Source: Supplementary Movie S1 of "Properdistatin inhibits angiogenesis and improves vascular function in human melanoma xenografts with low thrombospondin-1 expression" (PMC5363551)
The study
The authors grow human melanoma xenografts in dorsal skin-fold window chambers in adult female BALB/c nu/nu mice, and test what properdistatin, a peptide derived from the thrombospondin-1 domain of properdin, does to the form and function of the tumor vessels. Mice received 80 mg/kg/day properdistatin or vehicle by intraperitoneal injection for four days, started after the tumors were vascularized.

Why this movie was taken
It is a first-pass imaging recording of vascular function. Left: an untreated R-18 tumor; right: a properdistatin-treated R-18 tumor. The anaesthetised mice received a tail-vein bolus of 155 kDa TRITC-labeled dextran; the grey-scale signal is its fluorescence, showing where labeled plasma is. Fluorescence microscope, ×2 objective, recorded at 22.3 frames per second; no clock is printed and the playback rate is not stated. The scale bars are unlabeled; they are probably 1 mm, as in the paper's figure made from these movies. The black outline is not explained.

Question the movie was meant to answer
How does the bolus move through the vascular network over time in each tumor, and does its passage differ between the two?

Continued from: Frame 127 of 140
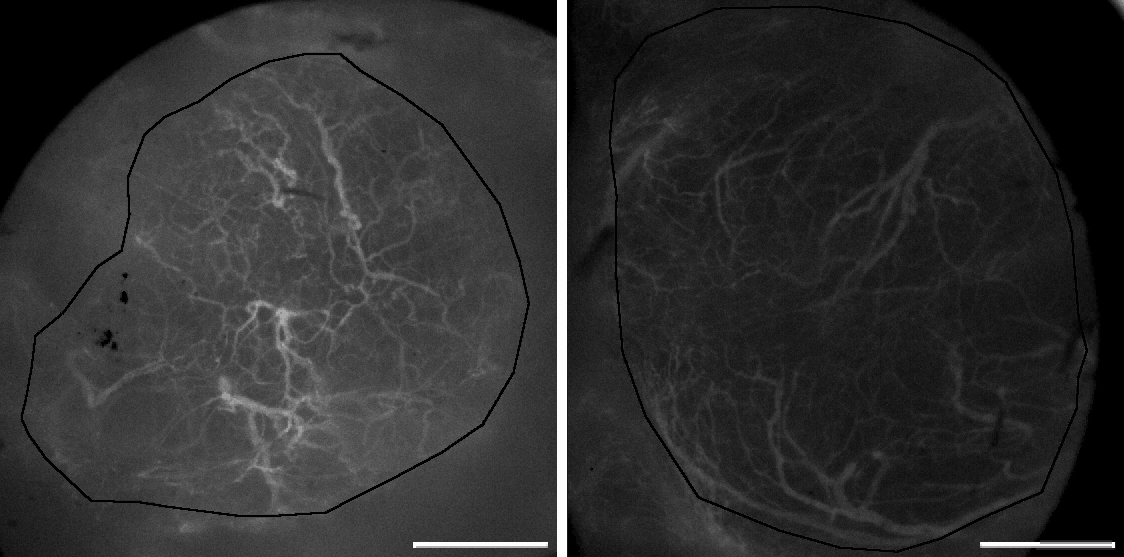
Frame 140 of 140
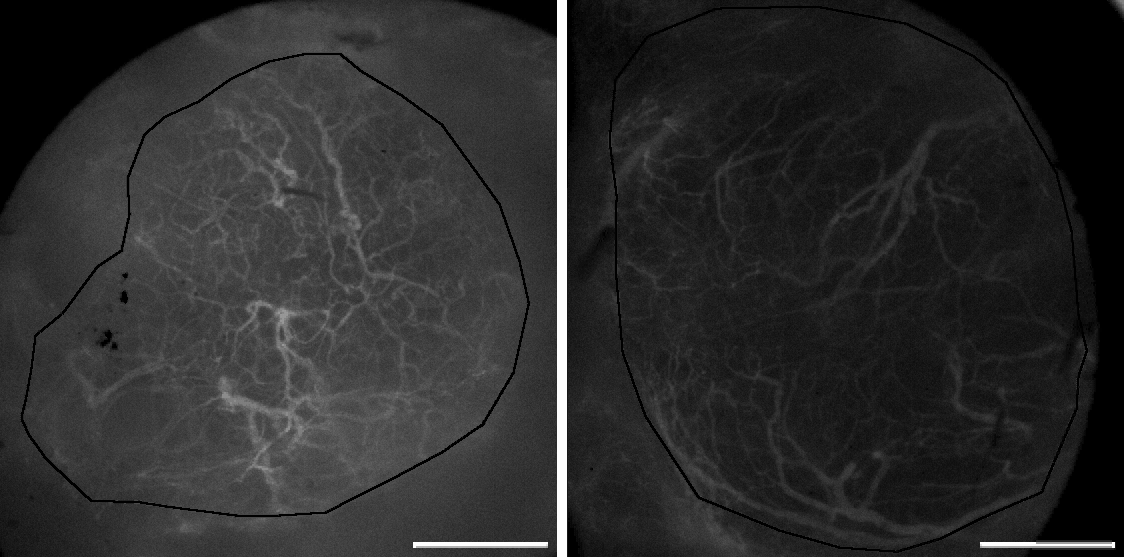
Most of the first-pass bolus has left both networks, and the remaining plasma is probably approaching a mixed concentration; changes over this last interval, about 0.58 s if every recorded frame is shown, are small. In the treated tumor, the upper arched trunk now dims slightly, while the converging bundle and lower border veins fall less relative to their surroundings. A second, diluted wave whose peak has passed through the arteries and is reaching the veins would look like this, but the evidence is modest.

In the untreated tumor, the small upper tree and long trunk stay level or stand out slightly more, so its second arterial arrival is probably still rising or at its plateau. The central junction and lower collector lose about a tenth of their signal yet stay above the surrounding mesh, so venous plasma is probably still being diluted as slow paths empty.

Across the movie, labeled plasma reached the main veins sooner after arterial filling in the treated tumor, consistent with lower resistance or shorter, less tortuous paths. In a separate study of the same tumor line, properdistatin removed small-diameter vessels and shortened blood supply time, and the authors inferred lower geometric resistance (PMC5469039). This movie cannot say whether properdistatin caused the difference here: depth, feeding-vessel anatomy and bolus shape could also differ between these two animals.

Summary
Host arterioles supply each melanoma, its network of small vessels distributes the plasma, and host venules drain it. If every recorded frame is shown, the movie covers about 6.2 s. Labeled dextran entered both tumors at about 0.3–0.4 s and filled branching arterial trees by 0.8 s (frame 19); the largest untreated tree filled from the tumor's interior outward. Arterial trunks stopped gaining on their surroundings at about 1.3–1.4 s (frames 29–32), while fine vessels kept filling. In the treated tumor, the upper feeder then dimmed while a converging bundle of probable venules brightened (1.7–2.0 s, frames 38–45). Its lower centre filled late and drained into veins along the border (2.5–4.0 s). In the untreated tumor, plasma spread through a dense, tortuous mesh; collecting vessels emerged at about 2.0–2.5 s (frames 45–57), were bright by 3.3 s (frame 75) and reached peak signal at about 3.1–3.9 s. Both networks then faded. Arteries regained a little prominence in the treated tumor from about 3.5 to 5.1 s and in the untreated tumor from about 4.8 s to the end, probably recirculation in both. No spreading halo suggested marked leakage.

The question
The movie answers this partly. It clearly shows the bolus passing from arterioles through small vessels to veins in both tumors (frames 19–91). It also suggests that passage differs. Measured from half-filling of an arterial trunk to half-filling of the drains, the lag was about 1.3–1.6 s for the treated tumor's bundle, kinked lateral vessel and border vein, and about 1.5–2.5 s for the untreated tumor's collectors. The ranges meet, and the treated tumor's latest drains took 2.2–2.5 s, so faster transit does not apply to its whole network. Over all resolved vessels, the median delay after the arterial peak differed little (about 1.1 s treated, 1.2 s untreated); the slowest tenth differed more (beyond about 2.2 s and 2.7 s). These times depend on the playback assumption and on signal measured above out-of-focus haze. A related study found shorter blood supply times in groups of properdistatin-treated R-18 tumors (PMC5469039), but one animal per group here cannot show that properdistatin caused the difference.

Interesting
First, the treated tumor contains regions with different timing: its upper part clears while its lower part is still filling its drains (frames 57–91). Separate feeders or higher local resistance could explain this. I am confident of the delay, not its cause. Supply-time maps with hypoxia staining would test whether late regions are poorly oxygenated.

Second, drainage layout differs. Wide veins collect along the treated tumor's lower border, whereas bright collectors converge inside the untreated one (frame 91). This could alter path length independently of treatment. I am fairly sure of the layout, unsure of its meaning. Imaging the same tumors before and after dosing, with flow direction tracked, would test it.

Third, in the untreated tumor a late-filling, wider trunk runs beside an early upper artery, roughly 0.1–0.2 mm away if the scale bar is 1 mm. The two are visible side by side at frame 57, and the wider one stays dark while the artery is at its brightest, so they are separate vessels, probably an artery and vein pair. I am confident of that, but whether they exchange or shunt plasma is a guess. Two-photon imaging with red-cell tracking and arterial markers would decide.

